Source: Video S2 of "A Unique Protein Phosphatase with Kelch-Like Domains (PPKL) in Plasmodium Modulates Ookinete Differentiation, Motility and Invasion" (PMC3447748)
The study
The authors replace the ppkl gene with a drug-resistance marker in this rodent malaria parasite, then follow the mutant through its life cycle in mice and Anopheles stephensi mosquitoes. The ookinete is the stage that develops from the fertilised zygote and, in the mosquito, crosses the gut wall.

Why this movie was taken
It belongs to the gliding motility assay. Parasites from 24 h ookinete cultures, grown from infected mouse blood, are embedded in dilute Matrigel and filmed by time-lapse video microscopy. This movie is the ppkl− mutant; Video S1 is the wild-type counterpart. Single greyscale panel that looks like transmitted light; no fluorescent marker is described for this assay. Speeds in the paper were measured over 10 min, but the frame interval and length of this movie are not stated. No clock, label or scale bar is seen in the first and last frames.

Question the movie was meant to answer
What movement, if any, does a ppkl− parasite show in Matrigel, for comparison with wild type?

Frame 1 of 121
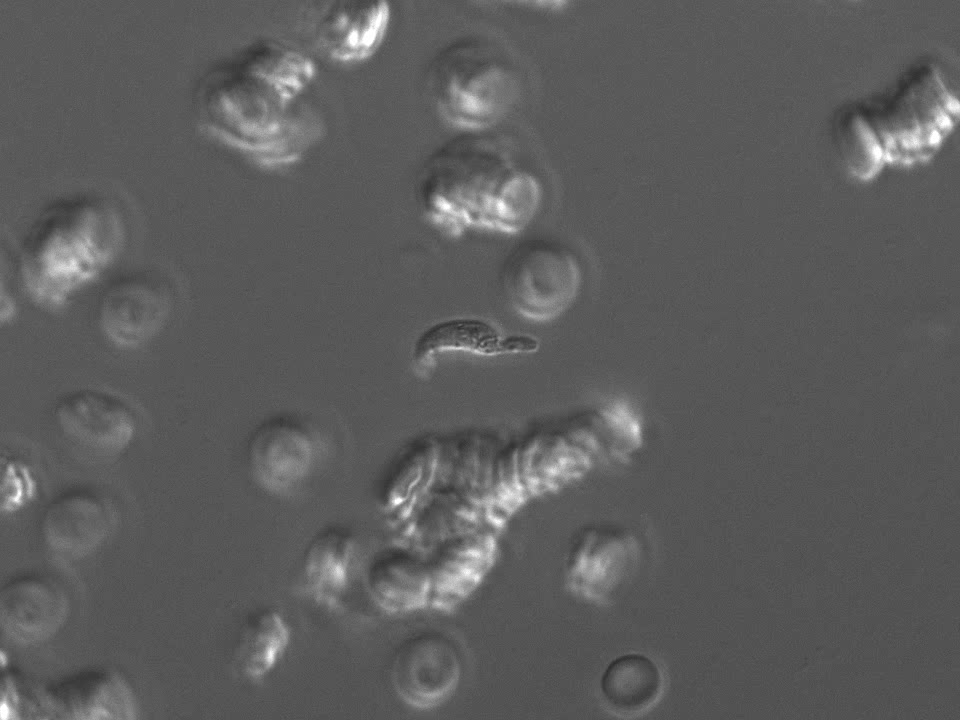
A single *Plasmodium berghei* parasite lies among mouse red cells, many stacked into rouleaux, in Matrigel that gives it something to grip. In a normal ookinete, a membrane skeleton of flattened sacs (the inner membrane complex) and underlying microtubules sets the crescent shape. From the apical end, micronemes secrete adhesins such as CTRP. An actin-myosin motor anchored to the inner membrane complex drives these adhesins rearward, so the cell glides forward, usually along a corkscrew path, without cilia or crawling protrusions. In the mosquito this carries it across the gut wall. The movie asks whether a cell lacking PPKL, a phosphatase with Kelch-like repeats, can still move this way.

This mutant has elongated to about two red-cell diameters, so it has progressed well beyond a round zygote. Its shape is irregular, though: a broad, curved, granular body narrows sharply to a slender lobe instead of tapering as one smooth crescent. This could reflect a poorly organised cortex or incomplete outgrowth from the zygote; one frame cannot decide. The granules near the constriction may include haemozoin pigment. I cannot tell which end is apical, and the blurred material at the opposite tip may be attached debris or an out-of-focus part of the cell. Movement cannot yet be judged; the surrounding red cells will serve as passive references for drift.

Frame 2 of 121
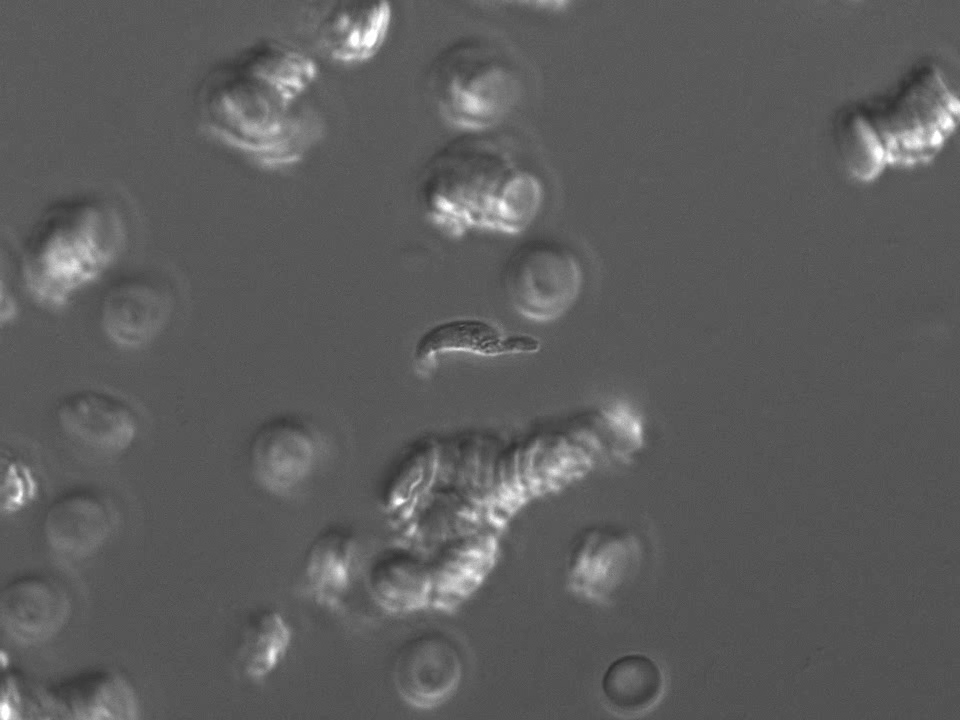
The mutant has not glided over this single interval. It shifts by only a sliver of a red-cell width, and the neighbouring red cells shift the same way by about the same amount, so the whole field has drifted slightly and the parasite has made no measurable progress of its own. Its bend, constriction and slender lobe are also unchanged, with no sign of the flexing or rotation about the long axis that often accompanies ookinete gliding.

One step cannot show that the motor is inactive. Wild-type ookinetes in other Matrigel assays advance roughly a red-cell diameter per minute, so if the frames are only seconds apart (the interval is not given), even a normal cell would move only a small fraction of its length here. A stalled motor, poor adhesion and a pause between bouts of gliding all remain possible.

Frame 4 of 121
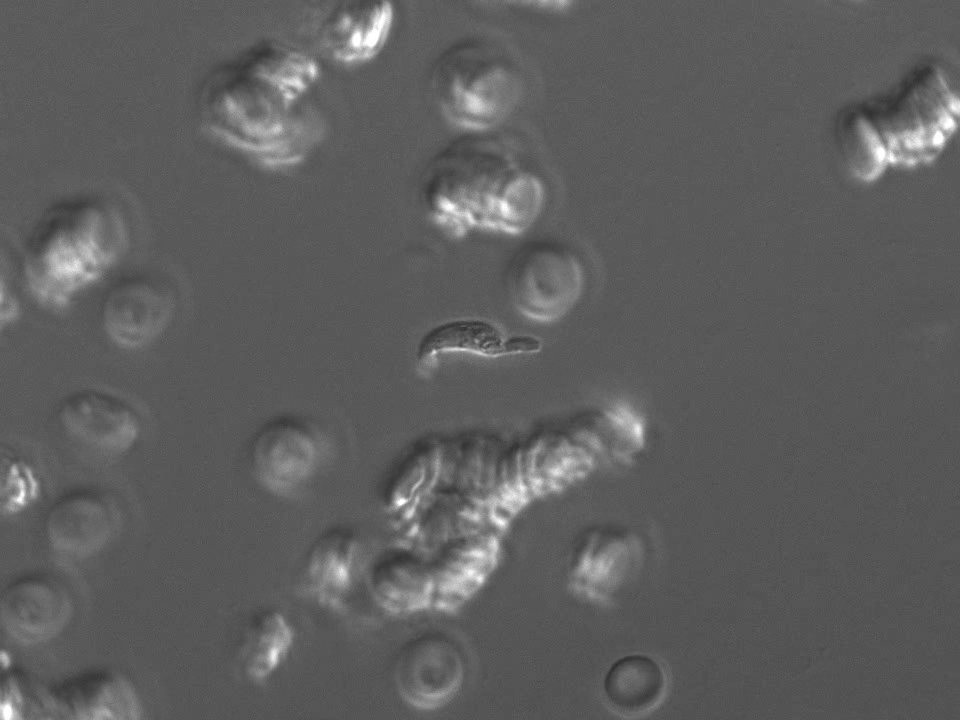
The mutant still makes no headway: it shifts by the same small amount and in the same direction as the red cells around it, so this is continued drift of the field rather than gliding.

The parasite may not be wholly inert, however. At its constriction, the shoulder of the broad body looks blunter and the notch beside the slender lobe deeper, while the granules there have changed their arrangement. At the other end, a bright point strengthens where the bent tip meets the blurred material. The overall bend and length hold steady. The neighbouring red cells keep their focus, which makes a general focus change less likely, though a slight tilt of this one cell could explain changes at both ends.

If real, this could be a small roll about the long axis, local flexing of the cortex, or cytoplasm shifting through the narrow neck. A roll would suggest some working motor force without net travel, whereas internal shifting would say little about the motor. Such a small change needs to persist or repeat before choosing among these.

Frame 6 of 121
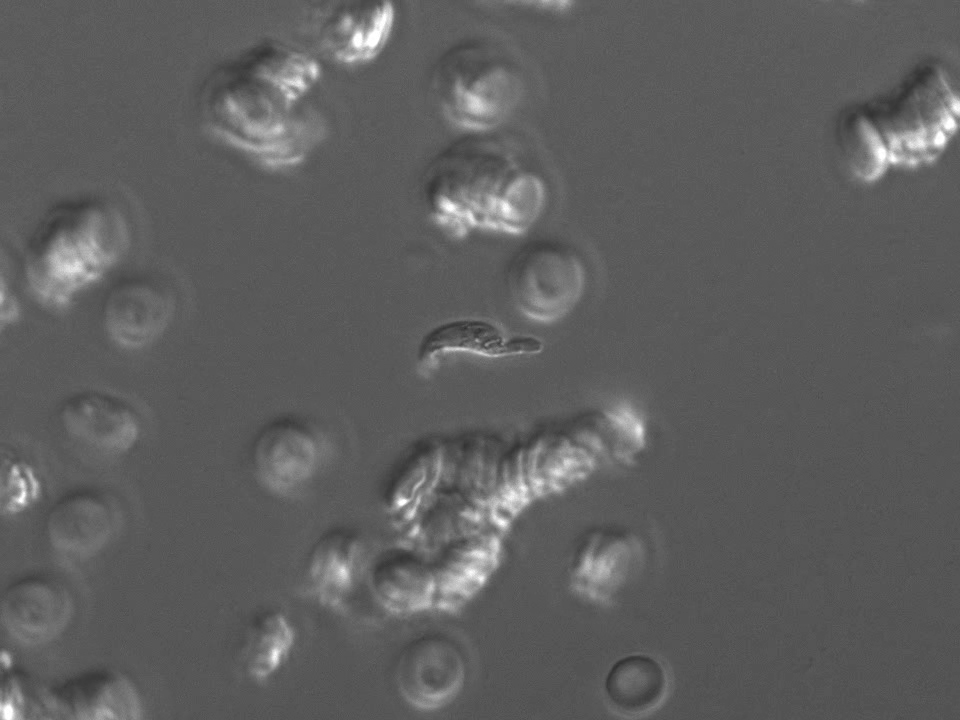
The parasite's constriction is changing shape again while the cell stays in place, so this mutant looks active but is not travelling. The blunt shoulder seen before has relaxed into a gentler slope, the notch has become shallower and the broad body now runs more smoothly into the slender lobe. The granules near the neck have rearranged from a rounded cluster into a more drawn-out pattern, and the bright point at the bent tip has faded. Both ends keep their positions relative to the neighbouring red cells, which hold their shape and focus.

Because the neck, the granules and the far tip change together with length and bend steady, a partial roll or tilt of the whole cell is the likeliest reading: an uneven cell presents a different profile as it turns. If so, the motor may be producing some force that is not converted into forward travel, perhaps through poor grip or a misdirected pull. Local bending at the neck or shifting cytoplasm could still look similar, and passive rocking is not excluded. The deeper notch noted earlier was therefore transient, not a lasting remodelling.

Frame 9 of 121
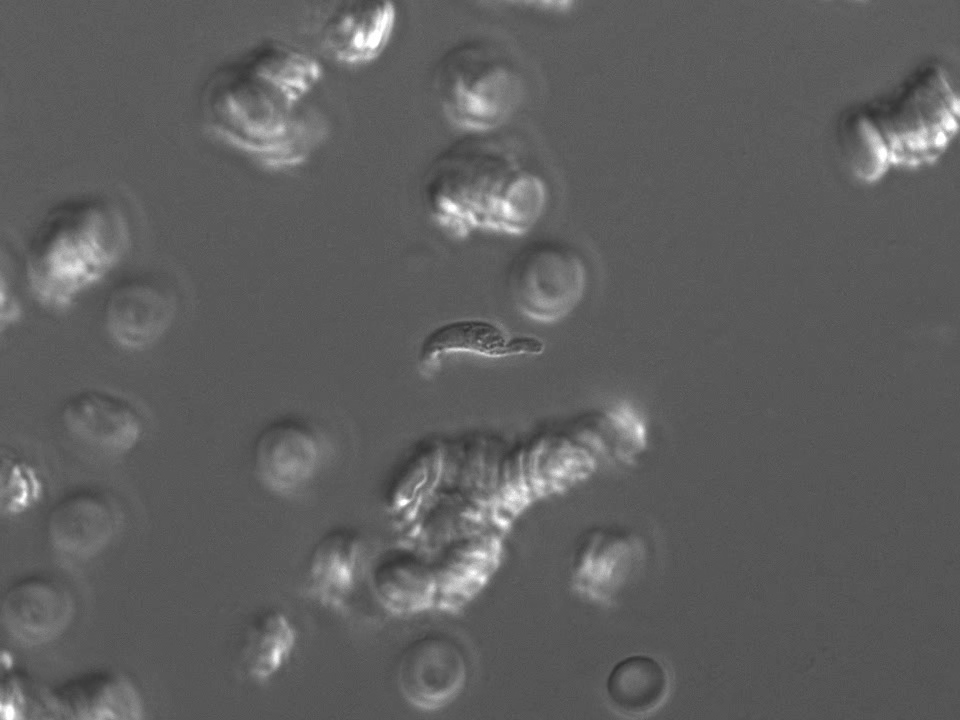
The mutant's neck has returned to its earlier shape, so the change there now looks recurrent rather than a one-off wobble. Over these frames the broad body's shoulder swells back into a blunt step, the notch beside the slender lobe deepens again and the granules regroup into a more rounded cluster behind it. The bright point at the bent tip also begins to return, in the last frame. The cell still makes no headway: both ends shift only with the drifting red cells.

The repeat makes me less confident in the roll I favoured earlier. A bent cell turning far about its long axis should also change its projected curve, yet the bend holds steady. Local flexing at the neck, or cytoplasm pushed back and forth against it, fits at least as well there, perhaps where the cortex is weakly supported. The returning bright point keeps a small rocking of the cell possible. None of these shows that the glideosome motor is working, because productive gliding would need force transmitted to the Matrigel.

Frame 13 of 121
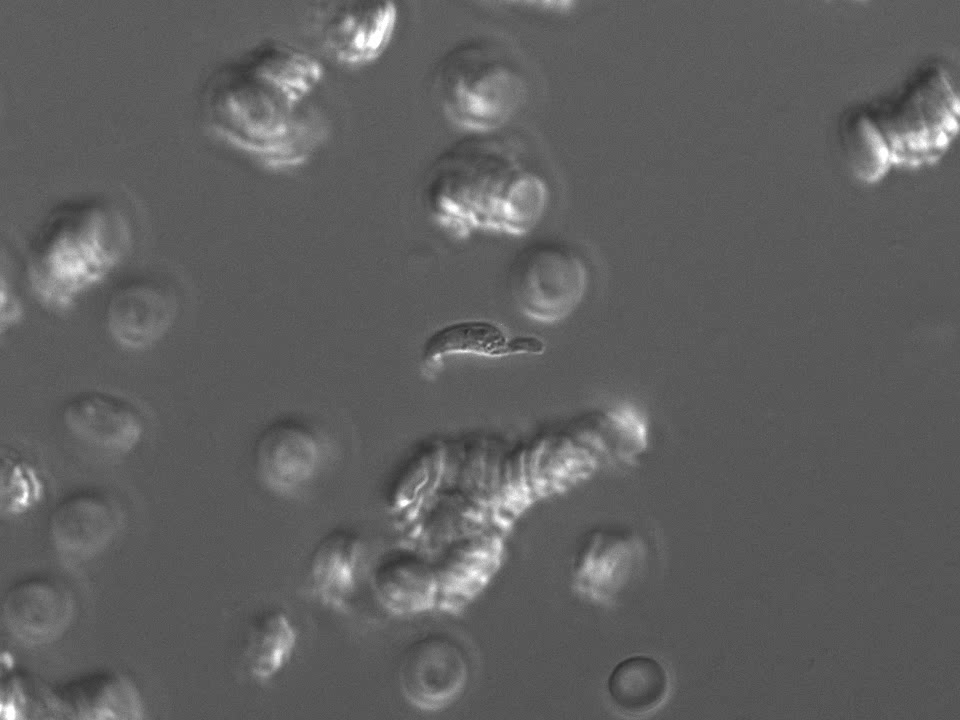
The mutant still does not glide, but its bent tip changes quickly: within about two frames it draws in by a few hundredths of a red-cell diameter, and the bright point where it meets the blurred material becomes strong and stays so. The slender lobe keeps its place relative to the neighbouring red cells, apart from the drift they all share. A small tilt or flexing of the broad body, with the lobe held still, fits this better than a forward step.

Inside the neck region the blunt shoulder and notch largely hold, while the granules beside them regroup and end up more tightly clustered at the base of the slender lobe. Granules moving within a nearly steady outline point to local movement of cytoplasm there. Pigment-containing vesicles and other granules could jostle by thermal motion in fluid cytoplasm, so this need not be motor-driven.

The constriction itself persists, so it is probably a stable feature of this cell's misshapen cortex. With the frame interval unknown, a pause in gliding cannot yet be separated from a lasting defect.

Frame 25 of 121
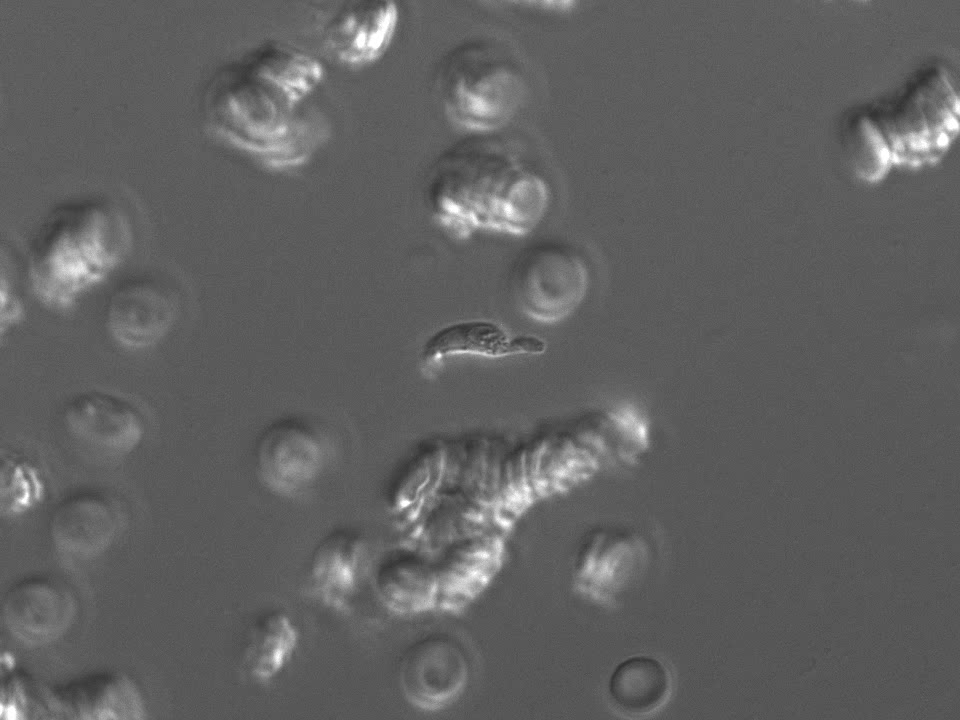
The mutant is still not gliding. Over this longer stretch both ends hold their places relative to the nearby red cells, and its length and bend are unchanged. A brief pause becomes a weaker explanation, though without the frame interval it cannot be ruled out.

Inside, the granules keep rearranging behind the constriction, and by the end they form a looser, rounded group set back in the broad body. The shoulder varies only slightly and the slender lobe stays put. This again fits local cytoplasmic movement or small flexing at the neck, neither of which needs a working glideosome.

The bright point at the bent tip, already present, strengthens further and then persists, so the tip has settled for now into the tilt it took up earlier; a local membrane change is possible, but this contrast cannot identify it. If the blurred material is attached to the surface, its failure to travel along the body gives no sign of the rearward transport that drives gliding.

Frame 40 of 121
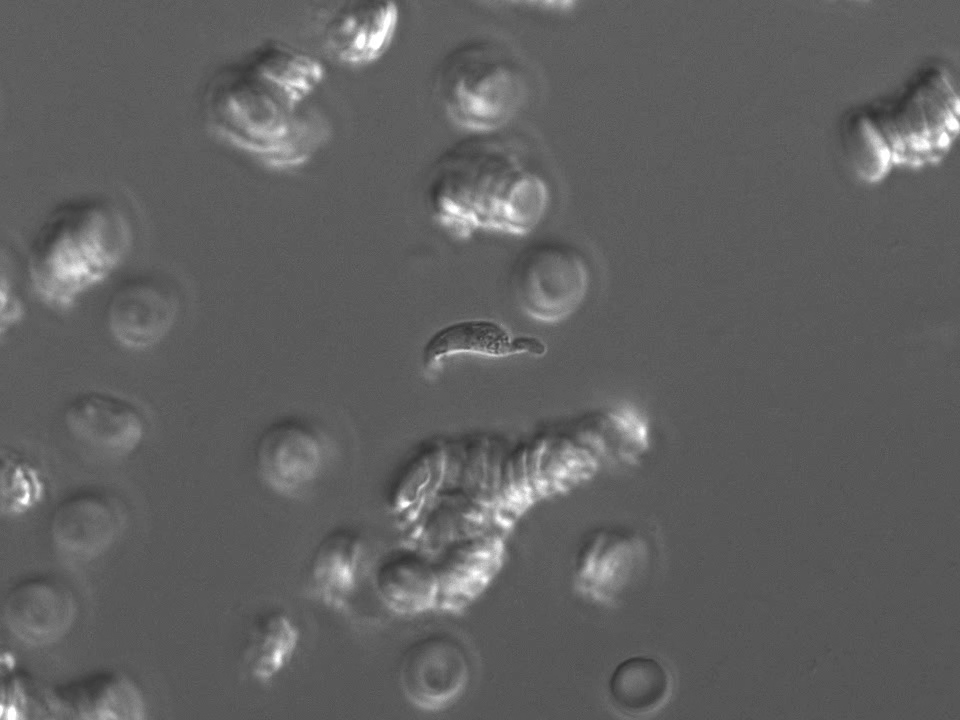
The mutant makes an abrupt movement of its own, though not a glide. Early in this interval, within about four frames, the broad body swings toward its convex side by about a fifteenth of a red-cell diameter, while the slender lobe moves much less and the nearby red cells do not step at all. The body therefore pivots against the lobe at the neck, and as it does so its profile becomes a more evenly curved crescent and the bright point at the bent tip fades. Its granules lose their rounded cluster and spread along the body. Over the following frames the body swings about halfway back and the bright point partly returns.

The movement is sideways to the long axis and quickly loses ground, whereas gliding would carry both ends forward. A flexible neck bending, or a tilt of the body on it, fits best, with granules redistributing inside. Because the red cells stay still, shared drift or settling of the field cannot explain it; a brief pull by the cell or a local release of tension in the gel around it could. No sustained rotation or forward glide follows.

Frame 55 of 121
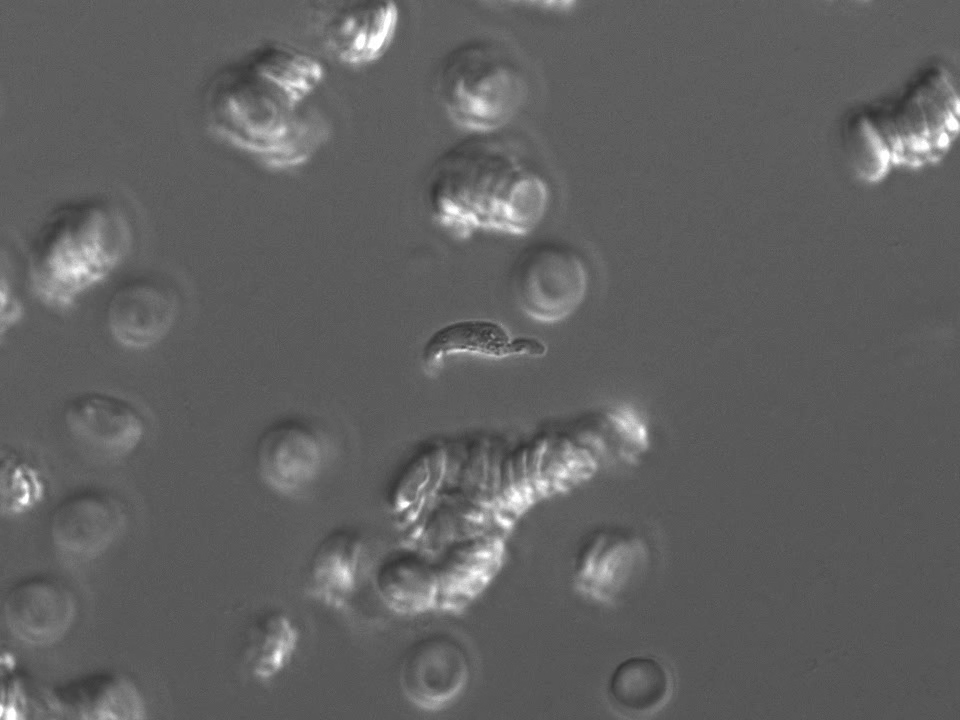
The mutant still fails to glide: across this interval both ends stay fixed relative to the adjacent red cells, and its length and bend are unchanged. It keeps shifting locally at the neck. The granules gather into a rounded group just behind the constriction, then loosen into a more drawn-out arrangement, while the shoulder again ends in a steeper step above the slender lobe. The smoother profile noted earlier was therefore not a lasting change of shape.

The bright point at the bent tip also becomes more distinct again. Its return fits slight back-and-forth rocking of the cell better than one-way settling in the gel, although the granules' changing arrangement suggests that cytoplasm is moving too. Thermal jostling could contribute to both, so neither shows an active motor.

The cytoplasm is apparently still fluid, so a wholly rigid, fixed-looking cell is unlikely. The missing step could be adhesin secretion, motor force or its coupling to the gel; this movie cannot distinguish them.

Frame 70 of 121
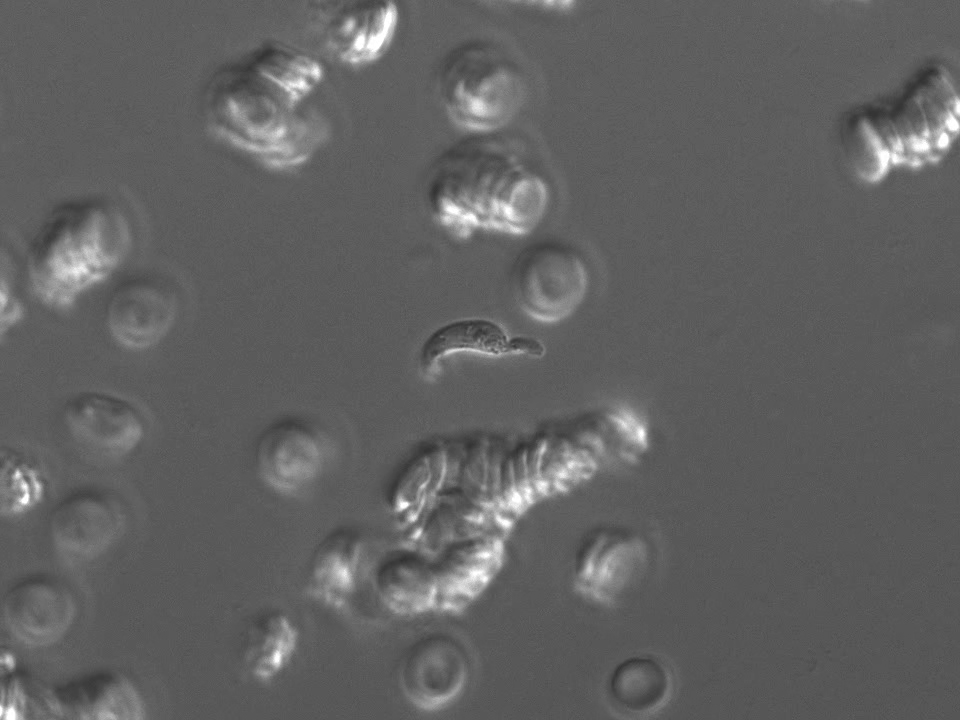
The mutant shifts by a small but real step of its own without going on to glide. It first creeps slightly toward the slender-lobe end. Then, over about six frames late in this interval, the lobe, the neck and the bent tip all move together toward the bent tip by some six to eight hundredths of a red-cell diameter. The neighbouring red cells do not step with it, so field drift does not explain the movement. A brief pull along the long axis with poor grip is possible, but so is a sudden give in the gel; only continued movement in that direction would suggest that the motor is gaining traction.

The granules again scatter and regroup, ending packed against the constriction, while the broad body's back becomes more evenly rounded and the bright point at the bent tip weakens. A slight tilt of the whole cell probably accompanies the shift, with cytoplasmic jostling superimposed. The slender lobe and neck persist, supporting a stable defect in cell shape rather than ongoing outgrowth.

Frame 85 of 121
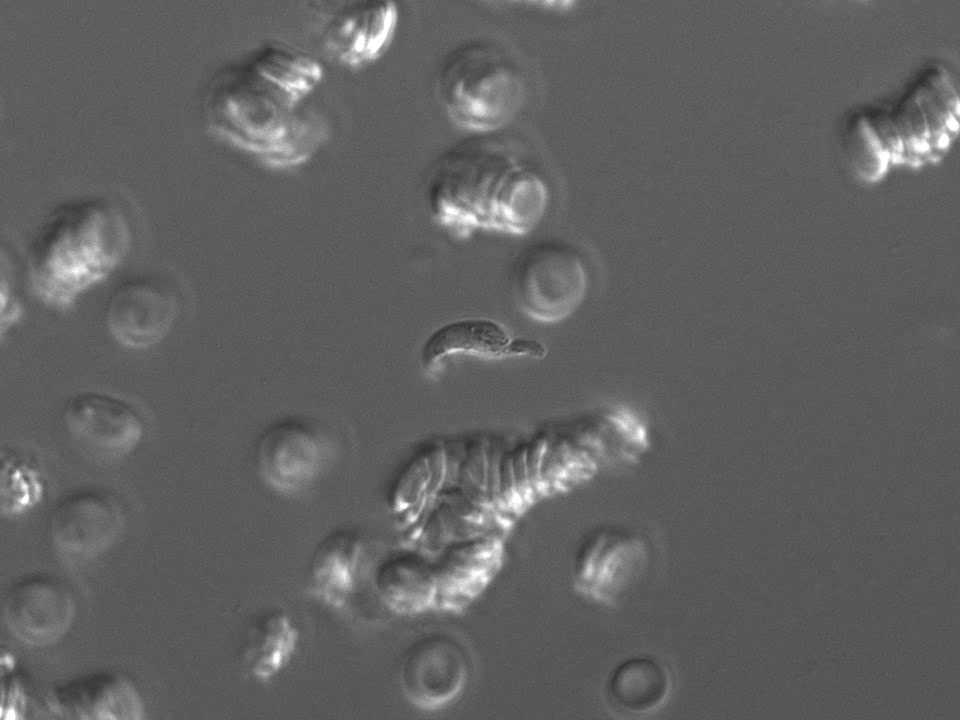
The mutant gives back only part of the step it made earlier, and does so slowly: over the whole interval the lobe end creeps back toward its former place by a few hundredths of a red-cell diameter, with the bent tip following less, while the neighbouring red cells show no matching movement. A glideosome gaining traction would be expected to carry the cell on in one direction, so a slow reversal fits elastic recovery of the gel, or of the flexible neck, better than the start of a glide. It could also mean brief force without lasting grip.

The granules again loosen from their cluster at the neck and lie more spread through the rear of the broad body, as the shoulder steepens and the notch sharpens. These resemble profiles the cell has already shown, so small tilts or local cytoplasmic rearrangements recur. Its overall length and constriction remain, with no net travel.

